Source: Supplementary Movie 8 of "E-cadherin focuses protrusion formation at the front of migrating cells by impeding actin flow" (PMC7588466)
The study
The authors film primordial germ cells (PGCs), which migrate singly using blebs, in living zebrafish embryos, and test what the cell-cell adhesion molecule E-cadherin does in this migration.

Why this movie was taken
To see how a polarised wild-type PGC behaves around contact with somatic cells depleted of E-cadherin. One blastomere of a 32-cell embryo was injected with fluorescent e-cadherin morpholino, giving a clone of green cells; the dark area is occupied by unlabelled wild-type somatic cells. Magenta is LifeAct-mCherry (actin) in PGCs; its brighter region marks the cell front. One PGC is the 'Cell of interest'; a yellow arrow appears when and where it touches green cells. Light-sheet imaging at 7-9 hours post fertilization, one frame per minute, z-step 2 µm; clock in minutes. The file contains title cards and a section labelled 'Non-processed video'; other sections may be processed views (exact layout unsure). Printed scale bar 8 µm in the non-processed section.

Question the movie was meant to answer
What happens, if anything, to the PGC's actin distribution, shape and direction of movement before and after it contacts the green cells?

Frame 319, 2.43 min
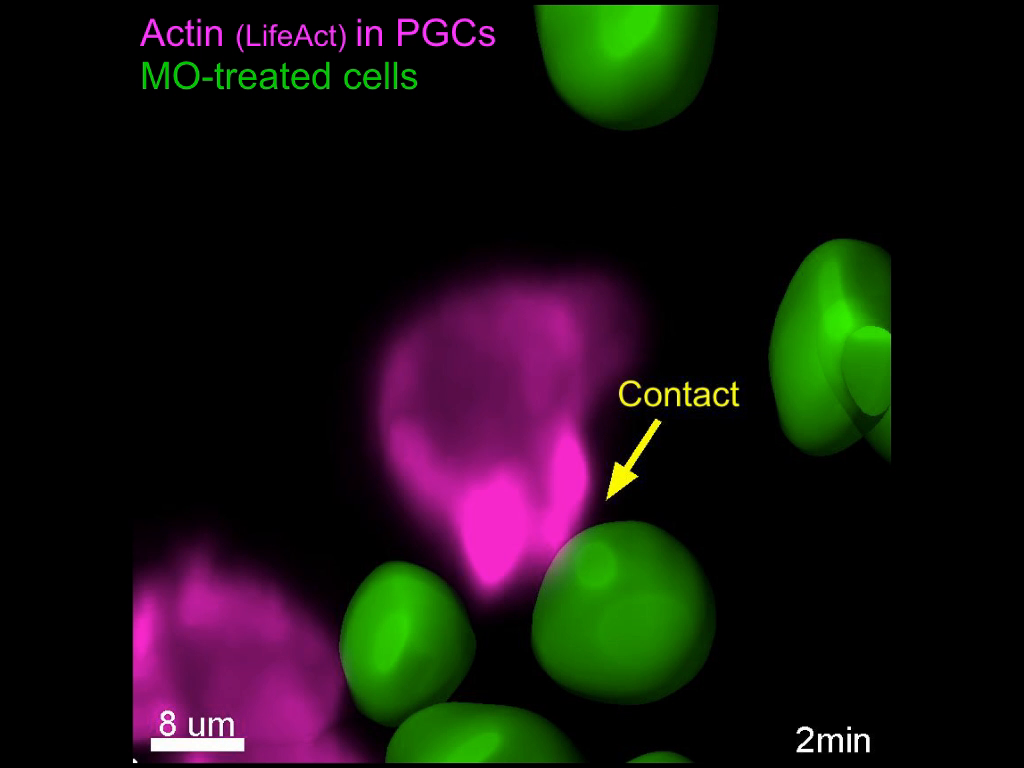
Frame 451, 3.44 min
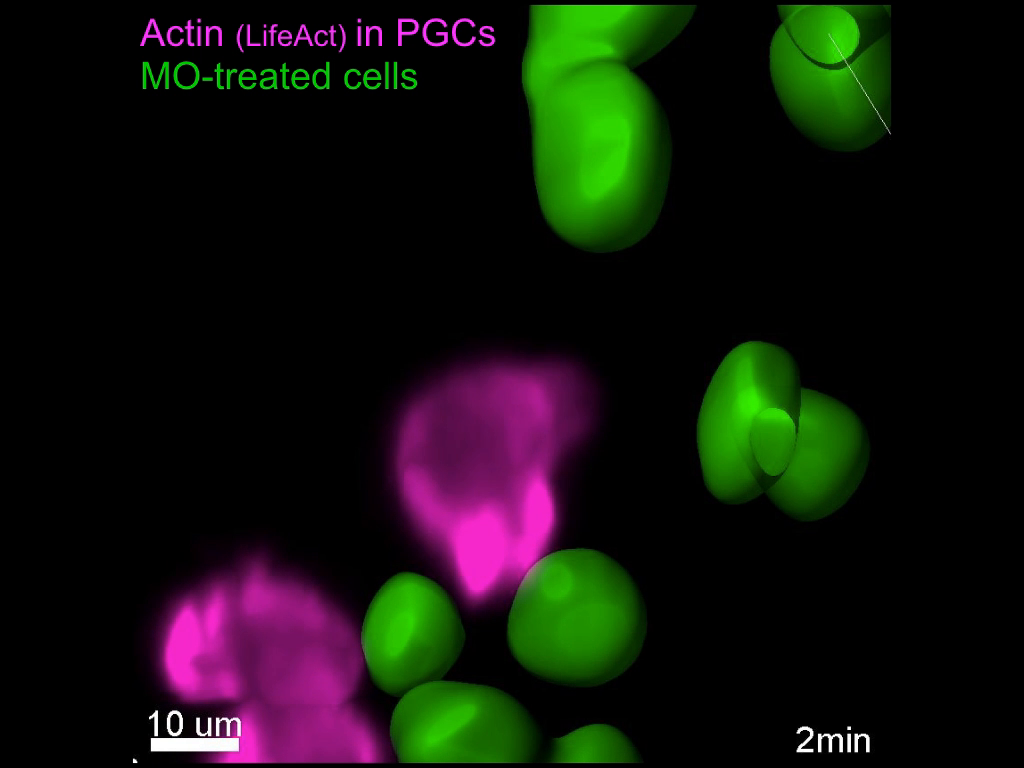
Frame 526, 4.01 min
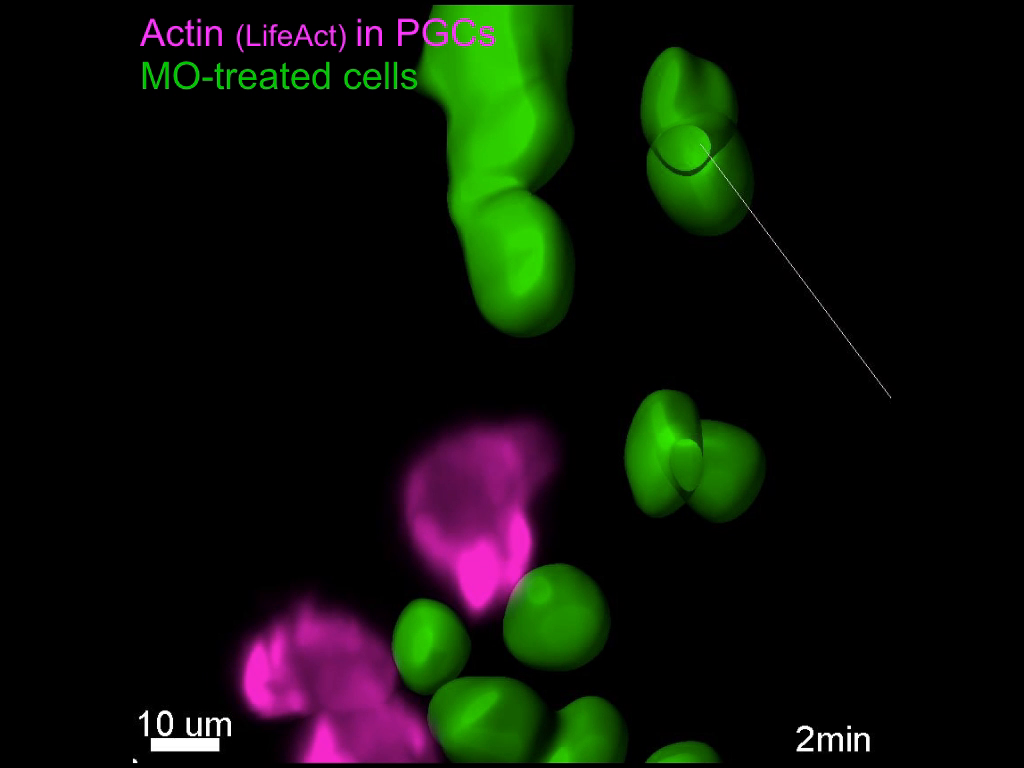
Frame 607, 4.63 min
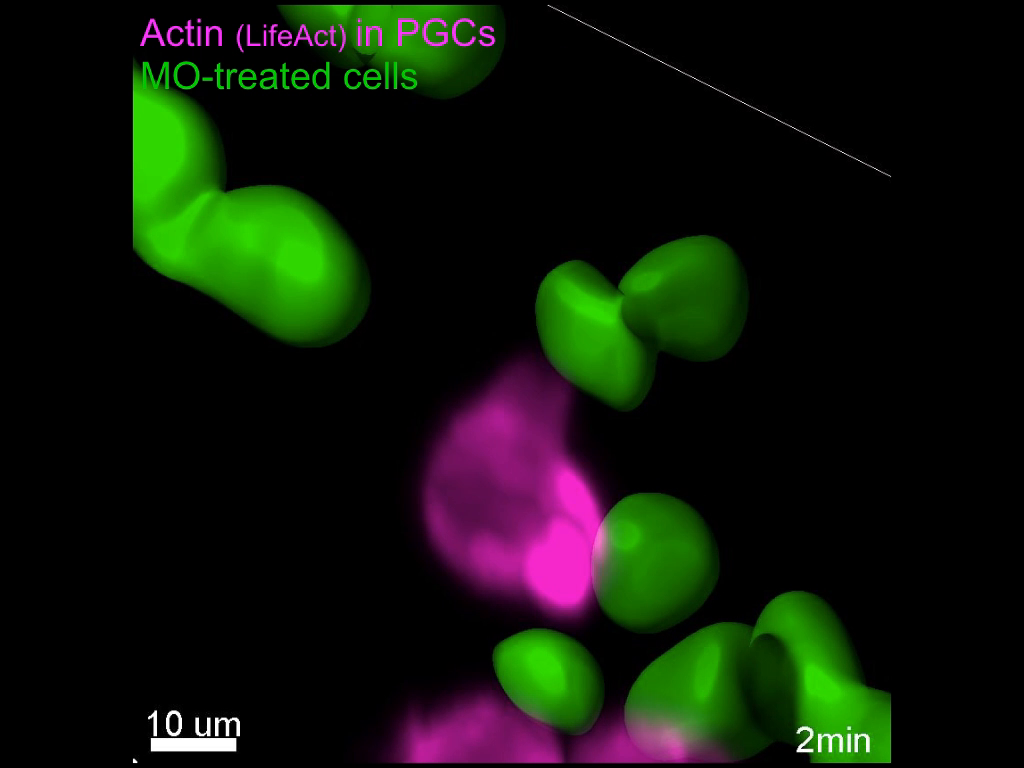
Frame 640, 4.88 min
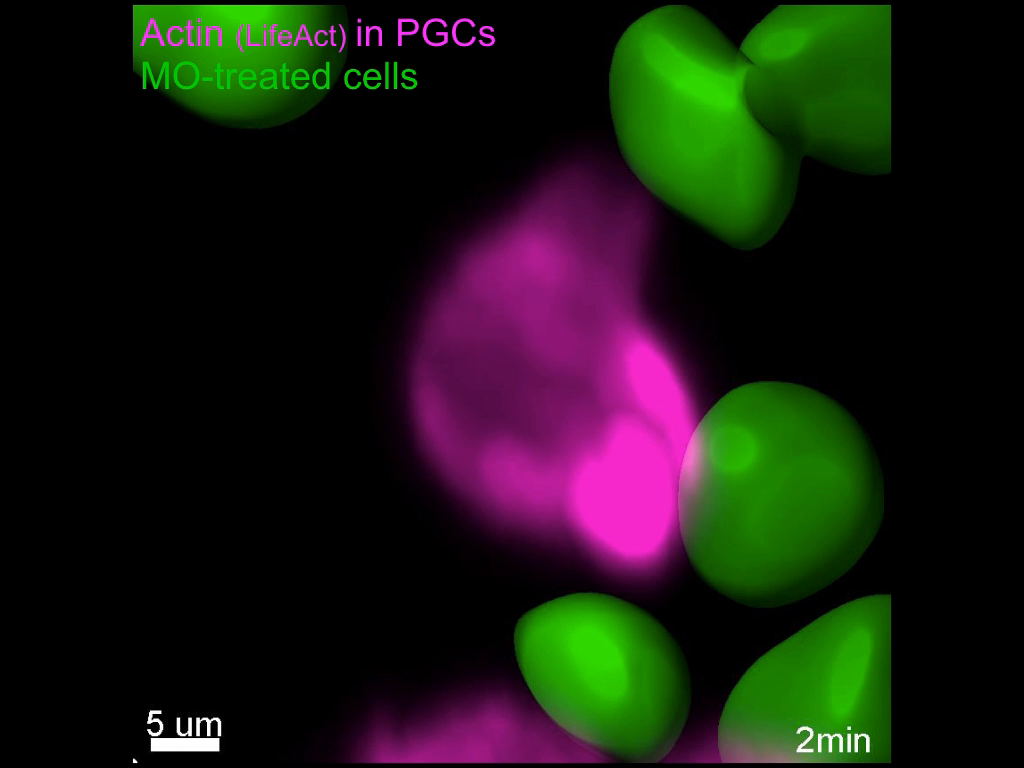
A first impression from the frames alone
Actin enrichment may travel round the cell during reversal instead of vanishing and reassembling at the other pole. Seen: the bright LifeAct sits at the tip at 2 min. At 3 min it forms a band on the flank beside the second depleted cell, running into the body. At 5 min it forms two patches on the side away from the clone, at 7 min it lies in a lobe on that side, and at 11 min it is a cap at the new front. These positions fall in order around one side of the cell. Inference: this could be cortical flow carrying an actin-rich patch, or a wave, or a 180° reversal made as a sweep. It differs from simple stripping at the contact followed by new assembly. One frame per minute and rolling of the whole cell leave other explanations open.

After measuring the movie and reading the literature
Germ cell's actin front turns through one side
After touching cells that lack E-cadherin, this one migrating fish germ cell makes a roughly nine-minute U-turn in which its actin-rich front appears at successive positions along one side, but the bright cap also fades and re-forms, so the film cannot show that one patch of actin travelled.

The deciding test cannot be run: one stack per minute cannot tell moving actin from actin that forms anew, and with LifeAct alone a rolling cell cannot be excluded. What follows concerns one cell, plus a partial parallel in a second.

A primordial germ cell moves towards its actin-rich end. Here one meets cells lacking E-cadherin and leaves the other way. The first reader saw bright actin at positions in order round one side and asked whether the actin travelled.

The order is there. Over 12 stacks the brightest LifeAct moves, from contact on, through 276, 224, 146, 141, 127, 71, 107, 68, 73 and 53 degrees, net about 223 degrees. Shuffled orders are rarely so smooth (p=0.002), and five definitions agree. But 7 of 9 steps in one sense is not beyond chance (p=0.074), and a neighbouring germ cell makes minute steps as large.

A travelling patch is not shown. The bright area collapses in 3 of 12 stacks (1, 9 and 10 min) and returns. Separate patches appear in 3 of 9 post-contact stacks, and no rotation matches the perimeter at 3 min to that at 2 min.

The cell body turns too. It slows from 7.5 to 1.7 um/min, curves through the left and recovers; actin bearing agrees with the next heading (mean cosine 0.94). Since both turn smoothly this is weak evidence: best of 11 time shifts, step correlation 0.66 or 0.39. The likeliest account is stepwise steering, where the part of the front next to the weakened one takes over. That contact caused it is untested; the front was already swinging the other way.

Movie 9 complicates this. In that cell, scored as losing polarity, a weak enrichment shifts in order from 243 to about 126 degrees over stacks 3-9 while the cell scarcely migrates, then jumps to 254 degrees. So an ordered shift may occur without a U-turn, and both a shift and a jump can occur in one cell. I raised the travelling reading slightly. Movie 7 shows no lasting sweep. In an apolar cell filmed every 5 s, cortical actin does not drift round.

The source paper has much of it: a different front position changing the trajectory and curved arrows on this cell at +1 and +2 min. Fig. 5e and Supplementary Fig. 10c pool change and loss of polarity. The group's review gives the same steering explanation. At the gut, germ cells mostly flip; this one passes through intermediate bearings. New are the angular course, the cap drop-outs and the partial repeat.

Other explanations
1. Transport of one cortical patch, or a circumferential wave (the finding's reading): about 12%. For: ordered bearings here and, more weakly, in Movie 9. Against: caps nearly absent at 9-10 min, several patches at once, no matched profile 2 to 3 min; Movie 9 ends with a jump of about 128 deg. In 5 s/frame Movie 5 cortical actin does not drift round an apolar cell (best shift 0 deg, r 0.90 at 5 s to 0.54 at 20 s), a different cell state and a decoded colour map, so indirect.
2. Strip-and-reassemble at the opposite pole (flip): about 10%. For: fading, several sites; usual at the gut. Against: intermediate bearings at 3-6 min, curved path.
3. Rolling of the whole cell: about 8%. For: long axis rotates with the front. Against: large shape change, cap does not persist. Not excluded.
4. Chance order of ordinary fluctuations or projection/camera artefact: about 5%. For: random-sign p=0.074; neighbour steps as large. Against: shuffle p=0.002; camera excursion only within stack 2.

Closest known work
Nearest: PMC7588466 (source, passages opened): same cell, turn drawn with curved arrows. Left as new: the minute-by-minute angular course, the cap drop-outs and the partial repeat in Movie 9.
PMC8260996 (opened; same group's review): touching side loses actin by faster retrograde flow, non-touching part of the front dominates; notochord contact re-forms the front away. Same explanation; no sweep in the passages read.
PMC4837475 (opened): PGCs at the gut mostly (70%) flip polarity rapidly, with minor actin structures at side and back and the new front at the old rear. Differs: this cell passes through intermediate bearings.
PMC5010735 (opened): mesendoderm cells reorient in tumbles or by a new actin-rich protrusion; different cell.
PMC9225946 (opened): zebrafish neutrophils slow, enrich front actin and turn; different cell and cue.
PMC2668753, PMC7850500, PMC8595366, PMC10553818 (abstracts only): ordered pseudopods, actin waves, neutrophil reorientation.

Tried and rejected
A single-patch track (several patches at once); perimeter cross-correlation as proof of transport (no match 2 to 3 min); camera motion as the cause; brightness cut-off as the cause (five versions agree); the permutation p of 0.0001 for actin against heading (ignores smooth turning; replaced by a time-shift null); the neighbouring PGC as an untouched control (it lies by green cells and becomes bright all over); my first by-eye statement that Movie 9 shows no ordered shift (withdrawn after); Movie 5 as a direct test (no reversal there).

